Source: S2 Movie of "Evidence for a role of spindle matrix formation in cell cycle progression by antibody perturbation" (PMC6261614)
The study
The authors ask what the spindle matrix, a proposed membrane-less protein assembly around the microtubule spindle, does in mitosis. They film living syncytial Drosophila embryos, in which many nuclei share one cytoplasm, after injecting antibodies or drugs.

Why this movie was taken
It tests an antibody (mAb 6H11) against Chromator, a nuclear protein that is part of the spindle matrix. The embryo expresses Chromator-GFP (green) and Tubulin-mCherry (red; free and polymerized tubulin). The antibody was injected at interphase, in a smaller amount than in the companion experiment; the injection site is not marked in the frames. Antibodies are too large to enter a nucleus freely while its envelope is intact. Single-panel confocal time-lapse with a 63X objective; the clock runs from 0 to 28 min 54 s. A cycle at this stage normally takes about 10 min. The caption and figure legend differ on the exact stage at the start. No scale bar is shown.

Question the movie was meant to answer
After the antibody injection, how do the nuclei, Chromator and tubulin behave over time, and is this the same across the field?

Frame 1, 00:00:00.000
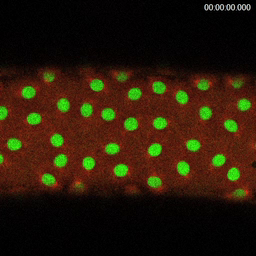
The embryo is a syncytium: its nuclei divide in one shared cytoplasm, normally about every 10 min and nearly in step, because Cdk1 activity rises and falls across the common cytoplasm. In a normal cycle, paired centrosomes nucleate microtubules outside each nucleus, then the envelope becomes permeable, tubulin enters and a spindle forms. In other work, Chromator moves off the chromosomes during prophase and joins a spindle matrix that forms before the envelope breaks down; Chromator also binds free tubulin, so the matrix is proposed to concentrate tubulin in the spindle region [PMC4114980]. The injected antibody tests whether these steps need Chromator. It should be held in the cytoplasm until the envelopes open, and because the dose is small and delivered at one point, it may reach some nuclei at a higher concentration than others.

For now the nuclei are intact and still before spindle assembly. Chromator-GFP fills each one, with a sharp border and almost none in the cytoplasm, while tubulin stays outside. Tubulin is slightly enriched around the nuclei, often at two opposite ends, which suggests separated centrosomes and so late interphase or early prophase; the frame cannot settle which. Nuclei look alike across the field, the dimmer ones at the edges lying where the embryo curves out of focus, so no antibody effect is visible yet.

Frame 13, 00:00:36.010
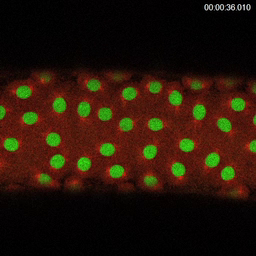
The nuclei are swelling and moving toward mitosis, with centrosomes building up their microtubule arrays while the envelopes still hold. Tubulin has gathered into clearer foci at opposite ends of many nuclei, and short fibres now radiate from some of them. This strengthens the earlier reading of separated centrosomes and favours prophase over interphase, probably because rising Cdk1 and related kinases are increasing microtubule nucleation at the centrosomes. Several nuclei are slightly elongated along the line joining their two foci.

Chromator-GFP still ends sharply at the nuclear edge and tubulin is still excluded, so the envelopes remain a barrier to large molecules, and antibody in the cytoplasm should not yet have reached nuclear Chromator in quantity. Chromator-GFP is modestly dimmer in every nucleus, but each nuclear cross-section has grown by about a fifth and its summed signal is unchanged. The protein is therefore probably being diluted in a larger nucleus, perhaps with a small focus shift, rather than bleached or released. The nuclei are still in step, with no regional antibody effect.

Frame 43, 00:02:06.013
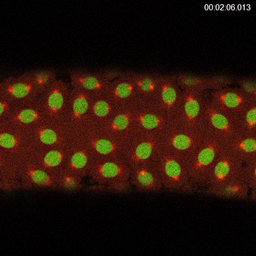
The nuclear envelopes have become permeable and tubulin is being concentrated in the nuclear regions, so the nuclei have passed from prophase into prometaphase. Tubulin stood at about 0.6 of its cytoplasmic level inside the nuclei until about 1:36, then rose to match the cytoplasm by about 1:55. By 2:06 it is about 1.2 times the cytoplasmic level in nearly every region in focus, without clear spindle fibres. Diffusion alone would stop at equality, so something inside probably retains tubulin before microtubules grow in; free tubulin bound by a Chromator-containing matrix is the proposed explanation [PMC4114980], though fine microtubules cannot be excluded. The centrosomes have sharpened into compact, bright tubulin foci against the nuclear ends, while the long radiating fibres have faded, as expected if rising Cdk1 activity favours short, dynamic microtubules.

Chromator-GFP is dimmer but still fills each nuclear region with a distinct edge. Its retention after tubulin entry suggests binding to chromosomes or to a matrix, although remaining envelope membranes could also slow its escape. The antibody probably now has access to Chromator. Entry is nearly synchronous, and a few upper-central nuclei were dimmer in Chromator-GFP beforehand, which could reflect focus or local antibody. Neither tubulin accumulation nor centrosome maturation is visibly blocked; spindle assembly is the next test.

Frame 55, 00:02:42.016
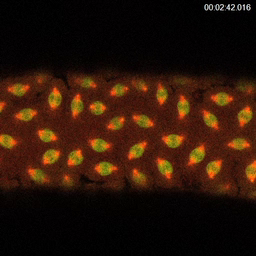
The nuclei are now building spindles: microtubules grow inward from the two centrosomes, so the poles that were compact foci at 2:06 become bright tubulin wedges reaching into each nuclear region. Entry at the ends fits other work in fly embryos, where the envelope opens first next to the centrosomes and persists around the sides. Tubulin also rises between the wedges, and many rounded nuclear regions become lens-shaped, probably as microtubules and motors push and pull along the pole-to-pole axis.

Chromator-GFP dims steadily but still fills the region between the poles. Unlike the earlier dimming, this comes with a faint gain in the cytoplasm, so some Chromator is probably escaping, although bleaching may add to the loss. This cannot yet be assigned to the antibody, since some may escape normally.

A nucleus near the lower right leads by several seconds, but all clearly focused nuclei begin assembly. The antibody at this dose has therefore not blocked the first steps of spindle formation; whether the spindles mature remains open.

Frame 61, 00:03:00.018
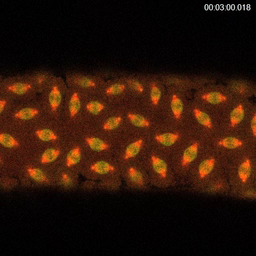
The spindles are filling in: microtubules growing from each centrosome push further toward the middle of the nuclear region, where tubulin keeps rising over these 18 s. Most regions become narrower and more pointed, and compact centrosomes can now be seen at many tips, just outside the broadening tubulin wedges. Growth is steady, with the lower-right spindle still slightly ahead.

Chromator-GFP continues to dim but stays confined between the poles, now overlapping more tubulin. Dark patches inside several regions, low in both signals, are probably condensing chromosomes. If so, the remaining Chromator is mostly around the chromosomes rather than on them, which favours retention by a matrix or leftover membranes over the chromosome binding suggested earlier.

Nuclei at the right shift leftward together while those at the left barely move, probably carried by cortical or cytoplasmic flow. All focused nuclei progress, so no block is visible yet; mature metaphase spindles have still to form.

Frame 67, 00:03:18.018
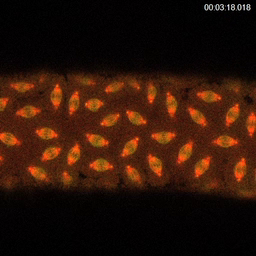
The spindles are changing from two separate half-spindles into continuous bipolar arrays, as microtubules from opposite poles fill the middle of each nuclear region. Over these 18 s tubulin spreads across the centre and resolves into lengthwise streaks, probably kinetochore fibres and overlapping pole-to-pole bundles. Darker gaps between them probably hold chromosomes, but no clear plate is visible, so late prometaphase fits better than metaphase.

Chromator-GFP fades further while still following the narrowing spindle outline, now overlapping tubulin almost throughout. This fits a spindle-associated matrix, though leftover membranes could confine it too; bleaching and escape remain possible causes of the loss.

The right-hand spindles keep moving leftward while many on the left now shift slightly the other way, so the spindles converge, probably through contraction or flow of the shared cytoplasm. All focused spindles advance together, so antibody reaching them has not visibly prevented bipolar assembly; chromosome separation is the next test.

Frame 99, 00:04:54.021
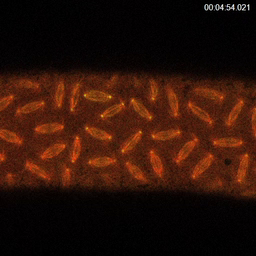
The spindles mature and then probably enter anaphase. Through about 4:18 each is a filled, bipolar array of metaphase type; by 4:36 interior tubulin thins into separate lengthwise bundles, and in the next 18 s spindles elongate markedly and narrow across the field, while tubulin near the poles dims. This fits kinetochore fibres shortening while sliding pole-to-pole microtubules push the poles apart. Chromosomes are unlabelled, so their separation is inferred.

The first regional difference also appears. Chromator-GFP gathers at the centrosomes of the upper-central spindles, emerging around 3:48–4:06 and then sharpening, and weakens with distance. The strongest spindle already has less tubulin than its neighbours before elongating. Chromator can occupy centrosomes in other Drosophila cells, but this gradient suggests that locally higher antibody redirects it there. It also strengthens the local-antibody reading of the dimmer upper-central nuclei noted earlier. Those spindles still elongate, so any effect so far is partial; exit from mitosis is the next test.

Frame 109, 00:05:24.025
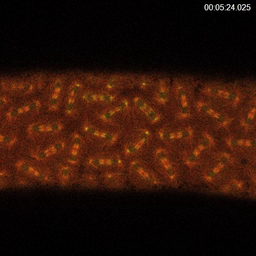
The spindles move through late anaphase into telophase, nearly in step across the field. From about 5:06, tubulin-poor patches open near both ends of each spindle and become distinct; these are probably the separated chromosome sets, which supports the anaphase reading. Tubulin is left concentrated between them as a central spindle, increasingly split into two blocks by a dimmer midline, while fibres spread from the poles as asters, as expected when falling Cdk1 activity stabilizes microtubules. Chromator-GFP is faintly visible in the patches, so it is probably returning to chromatin, as in normal mitotic exit.

The upper-central spindles also divide, although some have weaker central-spindle tubulin. Their centrosomal Chromator-GFP remains at several poles but blurs at the most affected spindle, through dispersal or a focus shift. Any antibody effect there has not blocked segregation. The earlier convergence has reversed: spindles on the right and left now move apart, probably carried by cytoplasmic or cortical flow. Rebuilding daughter nuclei is the next test.

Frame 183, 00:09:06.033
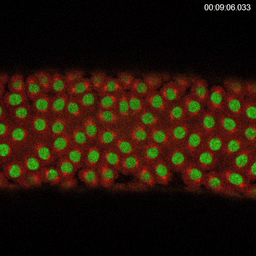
The embryo has completed mitosis and rebuilt its nuclei, so each spindle in focus has yielded two daughters and the field is now back in interphase, or nearing prophase. Chromator-GFP concentrates in the daughters by 6:00 and central spindles have largely dismantled by 6:36, as expected when Cdk1 activity falls and envelopes re-form. The nuclei then enlarge and brighten while cytoplasmic Chromator declines, which fits nuclear import; tubulin stays excluded. This recovery shows that much of the earlier dimming was reversible dispersal rather than bleaching. By 9:06 many nuclei have tubulin foci at opposite sides, probably separated centrosomes preparing for the next division.

The upper-central daughters refill more slowly: they are smaller and dimmer through 8:30, and still somewhat so at 9:06. A faint cytoplasmic Chromator haze and small specks linger among them, so locally higher antibody probably holds some Chromator outside. Restored envelopes may also trap antibody inside with Chromator, making the next mitosis the stronger test.

Spreading ends at about 6:00, and nuclei from both sides then drift inward again, so the shared cortex probably starts a new contraction as soon as mitosis ends.

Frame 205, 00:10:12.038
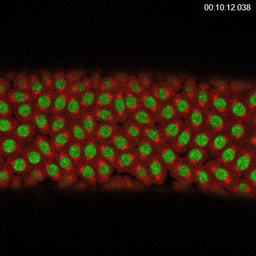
The nuclei are approaching their second mitosis, in late interphase or early prophase, with separated centrosomes building microtubules outside intact envelopes. Tubulin foci strengthen steadily at opposite ends of most nuclei, and several nuclei lengthen along the centrosome axis. Tubulin remains excluded and Chromator-GFP keeps a sharp border, so no envelope has visibly opened. Chromator looks slightly more mottled inside some nuclei, perhaps because chromatin is condensing, though noise limits this.

The upper-central nuclei also gain paired foci and keep pace. The Chromator haze between them has largely faded, and most have nearly caught up in brightness, although a few remain small and dim. Import has probably continued, possibly carrying in antibody-bound Chromator.

The two sides keep converging, mostly through leftward movement of the right side, as they have since telophase, and darker gaps open between their tubulin-rich territories. The inward movement therefore runs through interphase and is not confined to mitotic entry, which suggests a slow cycle of cortical contraction and relaxation. Any antibody effect has not visibly stopped progress toward mitosis; tubulin accumulation after envelope opening is the next test.

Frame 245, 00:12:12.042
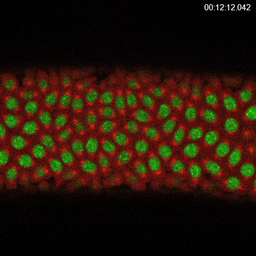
Most nuclei remain before mitotic entry, probably in prophase, with separated centrosomes holding their microtubules outside closed envelopes. Tubulin foci become more compact, Chromator-GFP keeps a sharp border, and tubulin remains excluded from well-focused nuclei. Chromator also becomes more mottled in some nuclei, probably as chromatin condenses. Interphase normally lengthens in later syncytial cycles, so the wait alone does not show an antibody delay.

The regional difference widens again. From about 10:30 several upper-central nuclei dim, and by 12:12 a few are nearly devoid of Chromator-GFP with tubulin signal over them, while close neighbours stay bright. Their envelopes may be leaking, or the nuclei may be sinking below focus while their centrosomes stay at the cortex. This tempers the earlier reading that these nuclei were catching up.

The left and right nuclei converge until about 11:30 and then pause, and the dark gaps between territories largely close, consistent with cortical movement. Tubulin entry is still the test.

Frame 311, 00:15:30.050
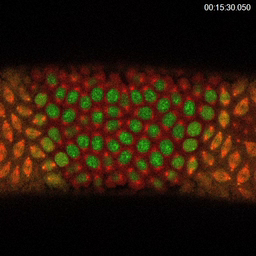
Mitosis is now entering from both ends of the field, while the central nuclei stay closed. Tubulin first invades nuclei at the right edge by about 13:12 and at the left only some 10 s later, and the change passes inward from neighbour to neighbour. By 15:30 the outer regions hold bipolar spindles, with tubulin near twice the cytoplasmic level, bordered by rounded nuclei just admitting tubulin. The centre holds tubulin at about half the cytoplasmic level and keeps granular, bright Chromator-GFP, probably on condensed chromatin.

In the outer spindles Chromator dims as cytoplasmic Chromator rises, so release is real, and tubulin still accumulates and forms spindles.

Mitotic waves normally sweep inward from both embryo poles [PMC3813724], so a wave alone could explain this order. But the first entry here was nearly synchronous, whereas the centre now lags by over two minutes; in a control-antibody embryo of the same study, a comparable field admitted tubulin within about half a minute. This suggests antibody imported into the central nuclei is delaying envelope opening. The lag extends well beyond the upper-central nuclei. Those dimmest nuclei form no spindles, which makes sinking likelier than the leaking suggested earlier.

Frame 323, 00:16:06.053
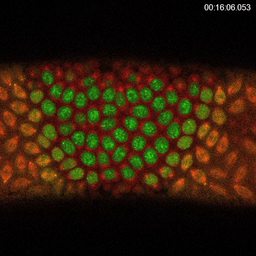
Mitotic entry keeps creeping inward from both ends, but only about one nucleus deep in 36 s, while most of the central nuclei remain held in prophase. Along the border, several more nuclei gain tubulin and lose some Chromator-GFP, so their envelopes are becoming permeable. The central nuclei still exclude tubulin and keep bright, granular Chromator, now with small bright dots, perhaps on condensed chromatin. The outer spindles remain bipolar, with lengthwise tubulin bundles and no clear anaphase.

Some border nuclei that had already begun to admit tubulin at 15:30 stay rounded, without wedges. About a minute after entry began their tubulin only matches the cytoplasm, whereas in the first mitosis, and in the neighbouring spindles, it reached about twice the cytoplasmic level in a similar time. Tubulin can therefore enter here but is hardly concentrated, which may be an early sign that its accumulation and spindle assembly weaken toward the centre, although some poles could lie out of plane.

Several very dim nuclei regain Chromator-GFP while centrosomal foci fade across the centre, as expected if the imaging plane now cuts deeper. This supports the sinking explanation over leaking.

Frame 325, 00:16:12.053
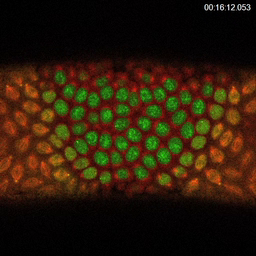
The system did not visibly change over these 6 s. The same nuclei form the border between the two states: those toward the centre still exclude tubulin and hold bright, granular Chromator-GFP, border nuclei contain both proteins, and the outer spindles remain bipolar with Chromator-GFP low. No further nucleus clearly admits tubulin, which fits the slow inward advance seen so far, although 6 s is too short to show that it has stopped.

All the nuclei and spindles shift together by nearly the same amount and keep their neighbours, so the embryo or stage was probably repositioned; cortical flow would be slower and had moved the two ends in opposite directions. The shift brings more of the left-hand spindles into view. These are also bipolar without clear anaphase, so the outer region on that side extends further from the delayed centre at a similar stage.

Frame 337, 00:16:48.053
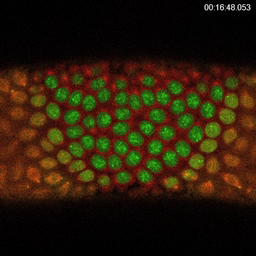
The outer, mitotic regions are pulling away from the delayed centre, whose nuclei still exclude tubulin. A second whole-field repositioning at 16:30 moves everything together, but beyond that the two sides separate by about one and a half nuclear diameters, led by the left, and the gaps among the nuclei widen. In the first mitosis the same reversal accompanied anaphase, so contraction of the shared cortex is probably relaxing as Cdk1 activity falls in the more advanced regions. No anaphase can be confirmed, because the outermost spindles blur and fade. Several dim upper nuclei regain Chromator-GFP, so the focal plane is probably still moving deeper.

Envelope opening advances slowly at the left border, where one or two more nuclei gain faint tubulin; the right border barely moves. Many border nuclei stay round, with tubulin spread through them and no clear wedges. Their tubulin reaches only about 1.1–1.25 times the cytoplasmic level, two minutes after entry began, far below the doubling seen in nuclei that built spindles, and they keep most of their Chromator. This strengthens the suggestion that antibody weakens tubulin accumulation and assembly here, though deeper focus may hide the poles. Central Chromator remains granular with bright dots, consistent with continued prophase.

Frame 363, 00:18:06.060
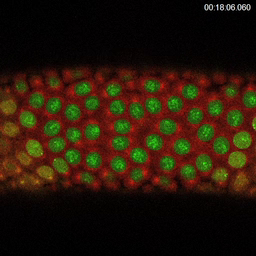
The inward advance of mitosis has stalled and is beginning to reverse at its border. The central nuclei still exclude tubulin and keep granular Chromator-GFP, so they remain held in a prophase-like state, and no new row opens. In the border nuclei tubulin peaked near 17:00, little above the cytoplasmic level, and is now falling, while their Chromator-GFP stays bright. No clear wedges ever formed in them.

These border nuclei stay rounded, smooth and swell, with cross-sections up by roughly a third; central nuclei also enlarge, though a deeper focal plane contributes. Retained Chromator, swelling and a fall in tubulin suggest that envelopes opened only partially and are now resealing. Antibody probably lets some envelopes leak here while preventing spindle assembly, although local cell-cycle arrest could do the same. Centrosomal tubulin has become clearer beside many central nuclei, which makes deeper focus a weaker explanation for the missing wedges.

The nuclei keep spreading, now fastest and even within the undivided centre, carrying most outer spindles out of view. Cortical relaxation thus continues around nuclei that have not divided, and tubulin strengthens around them, suggesting that the cytoplasm is moving toward mitotic exit without them. Anaphase in the outer spindles remains unseen.

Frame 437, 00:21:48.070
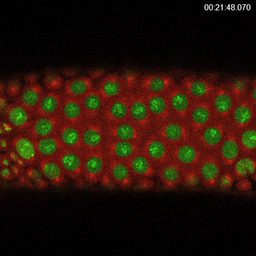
The embryo now holds neighbouring nuclei at different cell-cycle stages: the outer region is leaving mitosis while the centre stays arrested in a prophase-like state. At the left, small compact Chromator-GFP bodies appear from about 18:42, some in pairs, so chromatin is probably regaining Chromator after division. However, two border nuclei that had admitted tubulin shrink and break into irregular clumps, with no spindle or clean separation seen. Exit without segregation is likely there. About three minutes later these bodies are still tiny and not yet clear of tubulin, whereas first-mitosis daughters were enlarging well by then, so rebuilding is slower, though edge focus may contribute.

The large rounded border nuclei on both sides take another route. Their tubulin falls below the cytoplasmic level by about 19:00 and to roughly 0.6–0.8 of it by 21:48, while they remain swollen and rich in Chromator, so their envelopes have probably resealed around undivided chromatin. One at the left also regains bright, clumped Chromator.

Central nuclei still exclude tubulin, with Chromator in coarse bright clumps; their perinuclear tubulin becomes more diffuse. They keep enlarging, as expected if import continues through closed envelopes. Outward spreading slows. Partial, reversible leakage beside a centre unmoved by its neighbours' exit favours a local antibody block over a merely late mitotic wave.

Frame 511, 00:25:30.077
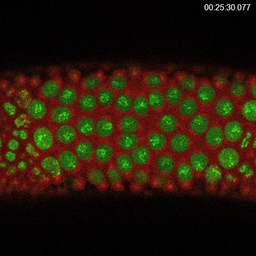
The embryo's cortex contracts again while the central nuclei stay arrested, so the shared cytoplasm is probably cycling without them. From about 21:50 nuclei on both sides drift steadily inward and pack closer, as they did from the end of the first mitosis through the following interphase. Central nuclei still exclude tubulin, hold clumped Chromator-GFP and continue to enlarge. Their centrosomal tubulin foci fade slightly; the plane is probably sinking too, since the nuclei look brighter and larger, so this cannot be assigned to microtubule change.

At the left, many compact bodies become rounder, larger nuclei with bright Chromator. Tubulin over them falls from above to below the cytoplasmic level by about 24:40, so envelopes have re-formed and import is recovering, later than in the first mitosis. Nearer the border, lobed clumps still overlap with tubulin, and an elongated, unseparated body enters view at the right, consistent with failed segregation.

The large border nuclei on both sides round up and hold out most tubulin while Chromator stays bright. This supports resealed envelopes and return toward interphase without division. The graded outcomes, from division to failed exit to arrest, fit a local antibody dose.

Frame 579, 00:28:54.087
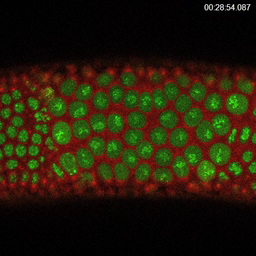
The embryo ends with its central nuclei still undivided, while the left-hand region has completed another division. Daughters drifting in from the left are small, round, evenly spaced and twice as densely packed. They brighten with granular Chromator-GFP and exclude tubulin, so import and envelopes have recovered; none visibly re-enters mitosis.

The central nuclei remain closed, with clumped Chromator, more than 15 min after the outer envelopes opened, and their cross-section is nearly twice what it was then. Import has probably continued through intact envelopes without division, though a deeper focal plane adds to the apparent growth. In a companion embryo given the same antibody, labelled histone shows compacted chromosomes inside similarly enlarged nuclei, which supports arrest with condensed chromatin. Between the two regions, lobed and elongated bodies persist without separating. Several become less mixed with tubulin and richer in Chromator, so envelopes probably re-form around unsegregated chromatin. Both sides continue converging, consistent with cortical contraction independent of central division.

A brief, probably shallower focus at 26:00 reveals tubulin foci beside central nuclei, so their centrosomal microtubules persist.

This spatial gradient supports local antibody-dependent arrest, probably before envelope opening. It cannot show whether tubulin accumulation requires Chromator in the centre, where tubulin never entered.

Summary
In a syncytial embryo, cytoplasmic Cdk1 cycles drive nuclei through division together, and envelope opening lets large molecules reach the nuclear contents. The first mitosis runs nearly in step. Tubulin enters nuclei from about 1:36, exceeds the cytoplasmic level by 2:06 before clear fibres form, and doubles by 2:42; bipolar arrays form by 3:18 and spindles elongate by 4:54. Chromator-GFP disperses but partly persists in the spindle region, then concentrates in daughter nuclei from 6:00.

The daughters approach mitosis by 10:12, and synchrony then breaks. Tubulin enters nuclei at the right by about 13:12 and at the left seconds later, and spindles form in these outer regions. The advance stalls by 18:06. Border nuclei admit tubulin to little above the cytoplasmic level, stay round without clear spindles, then lose it again. Central nuclei exclude tubulin, keep Chromator and nearly double in cross-section. At 28:54 the left holds small daughters at twice the central density, lobed bodies lie nearer the border, and the centre holds large, closed, undivided nuclei. Antibody trapped in daughters when envelopes re-formed probably explains the one-cycle delay.

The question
Partly answered. Behaviour clearly differs across the field, but mainly in the second cycle. The first mitosis succeeds everywhere in focus, with only mild upper-central differences. By 16:48, outer nuclei have spindles with tubulin having reached about twice the cytoplasmic level, border nuclei hold diffuse tubulin at only 1.1–1.25 times it with Chromator retained, and central nuclei retain Chromator and hold tubulin at about half. The 28:54 frame shows the outcomes: division, apparent failed segregation and arrest.

This pattern fits a local antibody dose. The study's other movies support antibody rather than a normal wave. A control-antibody embryo admitted tubulin across the field within about half a minute at its second mitosis; its third entry was less even, over about a minute, but complete. Two further embryos given 6H11 also divided once and then arrested with enlarged nuclei, one of them with outer nuclei opening beside a closed centre. Still, antibody was not visualized, the injection site is unmarked, and the control carries a different label. Because tubulin never entered the central nuclei, they cannot show whether Chromator is needed to concentrate it; they point to an arrest before envelope opening. The border nuclei suggest weak accumulation, but incomplete opening could explain that too.

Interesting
1. Nuclei spread (16:12–21:48) and converge again (21:50–28:54) after the centre arrests. Convergence also followed the first mitosis from 6:00. The cortical cycle may run on without local nuclear division, driven by the cytoplasm or by neighbours still cycling; in other embryos nuclei move collectively after each mitotic wavefront [PMC3813724]. The movement is clear, the cause uncertain. A Cdk1 activity sensor with labelled myosin would test this.

2. Large border nuclei admit tubulin slowly, peak at about 16:24–17:12 without a clear spindle, then fall below the cytoplasmic level by about 19:00 while swelling and keeping Chromator. Their envelopes may open partially and reseal. I am confident of the tubulin change, less of the mechanism. Labelled lamin or nucleoporin plus fluorescent dextrans of several sizes would distinguish leakage, resealing and focus change.

3. Chromator-GFP gathers most strongly at centrosomes of upper-central spindles during the first mitosis (about 3:48–4:54), well before the arrest, with fainter spots at other poles that may include tubulin signal crossing channels. Antibody may redirect Chromator, or simply reveal a normal centrosomal pool. I am fairly sure of the gradient, unsure of the cause. Injecting fluorescent 6H11 or control IgG, with a centrosome marker, would test it.

